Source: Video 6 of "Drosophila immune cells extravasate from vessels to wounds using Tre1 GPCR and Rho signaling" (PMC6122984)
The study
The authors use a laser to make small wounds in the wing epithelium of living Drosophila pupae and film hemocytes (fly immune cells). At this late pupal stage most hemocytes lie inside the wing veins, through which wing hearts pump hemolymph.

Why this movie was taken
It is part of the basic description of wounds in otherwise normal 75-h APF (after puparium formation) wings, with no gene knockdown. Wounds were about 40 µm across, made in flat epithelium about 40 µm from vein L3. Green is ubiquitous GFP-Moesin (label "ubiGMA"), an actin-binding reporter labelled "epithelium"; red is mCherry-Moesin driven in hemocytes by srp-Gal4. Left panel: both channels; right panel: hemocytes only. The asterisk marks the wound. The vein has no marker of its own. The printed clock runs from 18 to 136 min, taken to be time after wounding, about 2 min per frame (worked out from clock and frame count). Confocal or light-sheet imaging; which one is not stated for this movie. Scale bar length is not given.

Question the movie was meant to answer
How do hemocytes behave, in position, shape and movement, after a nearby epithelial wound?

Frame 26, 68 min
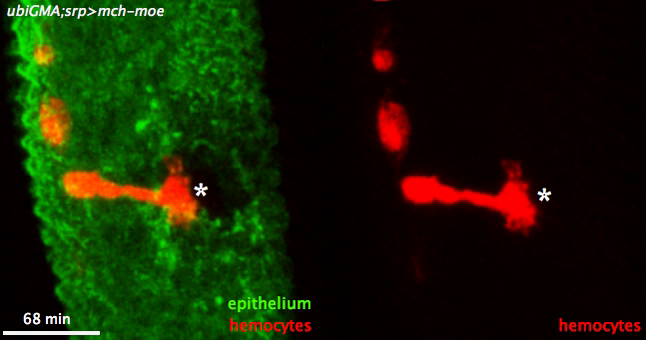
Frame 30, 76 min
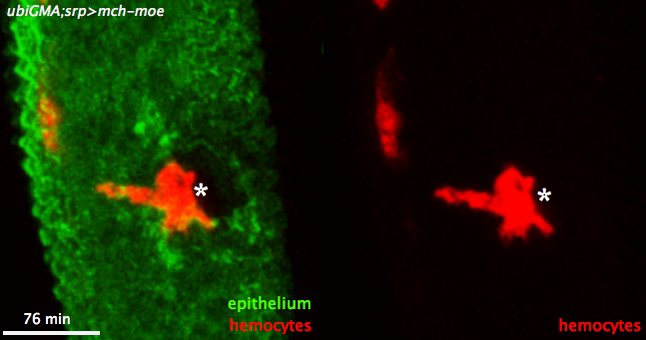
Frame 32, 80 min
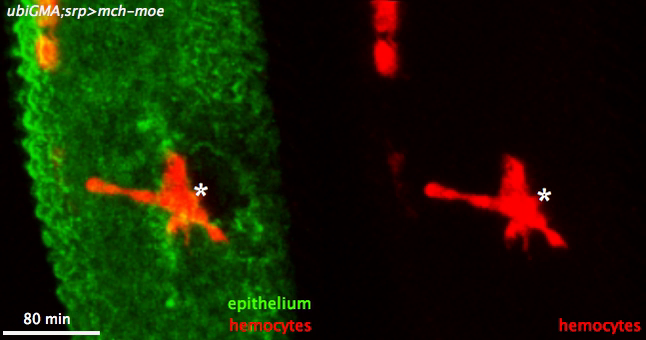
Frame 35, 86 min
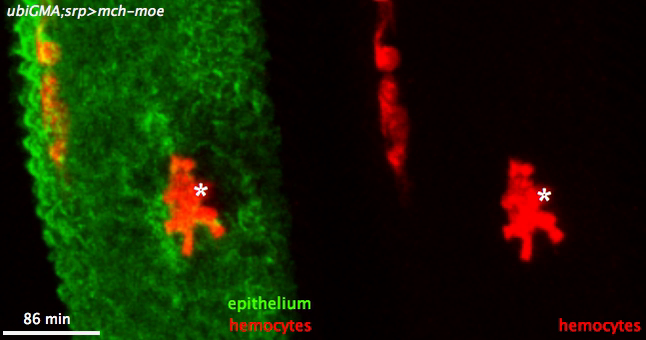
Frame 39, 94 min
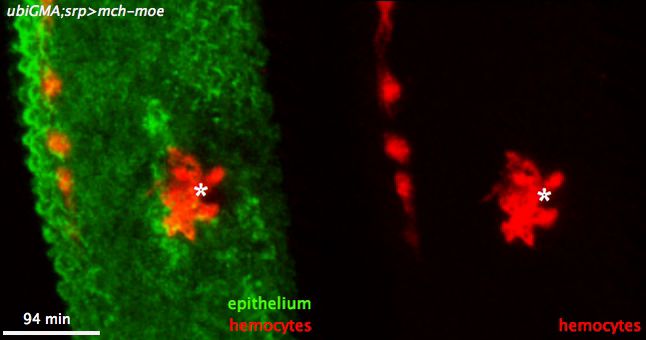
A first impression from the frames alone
A cell-sized rear knob backs toward the vein and vanishes as a compact hemocyte appears in the vein near the exit: possible return of a follower cell. Seen: from 78 to 82 min the stalk does not shorten. Its end rounds into a bright knob that edges toward the vein while the connecting neck thins to a thread. At 84 min the knob is gone and only a short spike remains on the wound cell. In the same frame a bright oval hemocyte lies in the vein a short way above the exit, where only dim cells or faint material were seen at 82 min. Inference: a second hemocyte that entered behind the first at 66-68 min may have detached and re-entered the vein, a reverse exit. Tail recoil or fragment loss are the alternatives. Recoil does not readily explain the earlier movement toward the vein, and the vein cell could simply have come down the column.

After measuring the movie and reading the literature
Bulb on an immune cell's tail suddenly disappears
In one fly wing wound, the tail end of the immune cell mass balled up, crept back about 10 µm to the vein's edge and was gone two minutes later; the film cannot show whether it was pulled in, pinched off, or was a second cell going home.

What cannot be tested comes first: with no nuclear label and one projected image every 2 min, this movie cannot show how many cells are in the mass, or where the vanished part went. A signal-balance test leaned mildly against my preferred reading.

After a hemocyte reaches the wound, its last step in leaving the vein is to pull in its tail. The first reader saw the tail end act oddly, and in this single event the pixels agree. I first reported no sideways drift; that was an error. The specimen drifts up to 6 px, and correcting it makes the movement larger: between 76 and 82 min the rear tip goes back 20 px, about 10 µm, to the vein's edge. Material gathers there while the neck empties and thins to 2 px. The knob, about 11 x 9 µm, holds 73k units, like a vein cell (median 61k). By 84 min it is gone, leaving a spike that disappears by 86 min.

The reader suggested a second cell going home. Its visible support, a vein cell appearing in the same frame, is weak: such arrivals followed 4 of 21 other empty windows after drift correction, 6 of 22 before. The cell is also larger than the knob, and would have had to move about 12 µm/min against mean vein speeds of roughly 3-4 (Fig. S3). The followed return in Video 7 took about 10 min. Yet this reading is not refuted: the knob reaches the vein edge, and outside signal falls 83k, about the knob's amount. The next largest unrelated fall is 71k, and clipping is heavy.

The argument that backward movement needs another cell is weakened by 1 hemocyte in Video 9 (tre1 RNAi) whose detached rear grows back to the vein (drift-checked in 40). Whether normal cells do so is not shown.

The paper presents this wound just before the thread stage as 'Tail retraction' (Fig. 2 Biii), and reports for another wound that 34.2% of emigrated hemocytes return, often by the same exit. Both readings are thus behaviours the source describes; only this tail end's bulbing, return and loss is not.

I lean to tail retraction with re-extension (45%), over second-cell return (30%), a shed fragment (20%) and a focus artefact (5%). The cause is untested and I claim nothing beyond this one event. A nuclear marker with 5-10 s stacks would decide.

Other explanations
1. A second hemocyte let go and re-entered the vein: about 30%. For: vein-cell-sized signal; the neck empties as the rear grows; the rim reaches the projected vein edge; the outside loss matches the knob; source reports return in 34.2% of emigrated hemocytes, n>25. Outside signal rose from 428k to 630k at f25-26, fitting a second cell or one cell leaving a dimmer vein. Against: reaching the f34 vein cell needs about 25 µm plus the wall crossing in 2 min, about 12 µm/min, against roughly 3-4 µm/min mean hemocyte speed in veins (read off Fig. S3 B, D), though bead flow averages 15 µm/min. The return in Video 7 took about 10 min, the cell stretched across the wall. A new vein cell has a 19% chance background (4 of 21; 27%, 6 of 22, uncorrected), and this one is larger than the knob (573 v 427 px).
2. Tail end pinched off as a fragment and swept away or lost: about 20%. For: 2-px neck, signal loss; a small ball persists apart at the vein in Video 9 f44-46, origin unproven. Against: a fragment left in place is excluded at f34; the knob is large.
3. Focus or display artefact: about 5%. Drift is now measured and does not create the movement; a z shift is untestable.

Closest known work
Nearest: PMC6122984 (source, opened): same wound shown as tail retraction, and hemocyte return reported in other cells. Left as new: only the description of this one tail end re-extending, bulbing and vanishing.
PMC13694715 (opened in passages): Tre1/GPR84 loss leaves uropods attached to vessels; fragments increase around knockout mouse neutrophils. Differs: passages read describe no such knob in a normal hemocyte.
PMC10431918 (opened in passages): neutrophil tails stretch and detach late. Differs: mouse.
PMC4504024, PMC7190919 (abstracts, a check, not opened): neutrophil reverse migration into vessels in mice.
PMC9950420 (abstract, a check, not opened): swellings on retraction fibres; a physical parallel only.

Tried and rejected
- First drift check: wrong, replaced by checks.
- Vein gain against outside loss at f33-34 (about 53k against 60k): vein totals swing by 100k or more, not evidence.
- Tracing the f34 vein cell to one above: ambiguous at 2 min.
- Nuclear hole in the knob: none, but its core is clipped, so this says nothing.
- Counting cells from red signal: vein material looks dimmer than outside.
- Videos 5 and 8 sampled, no comparable event (5 has no wound).

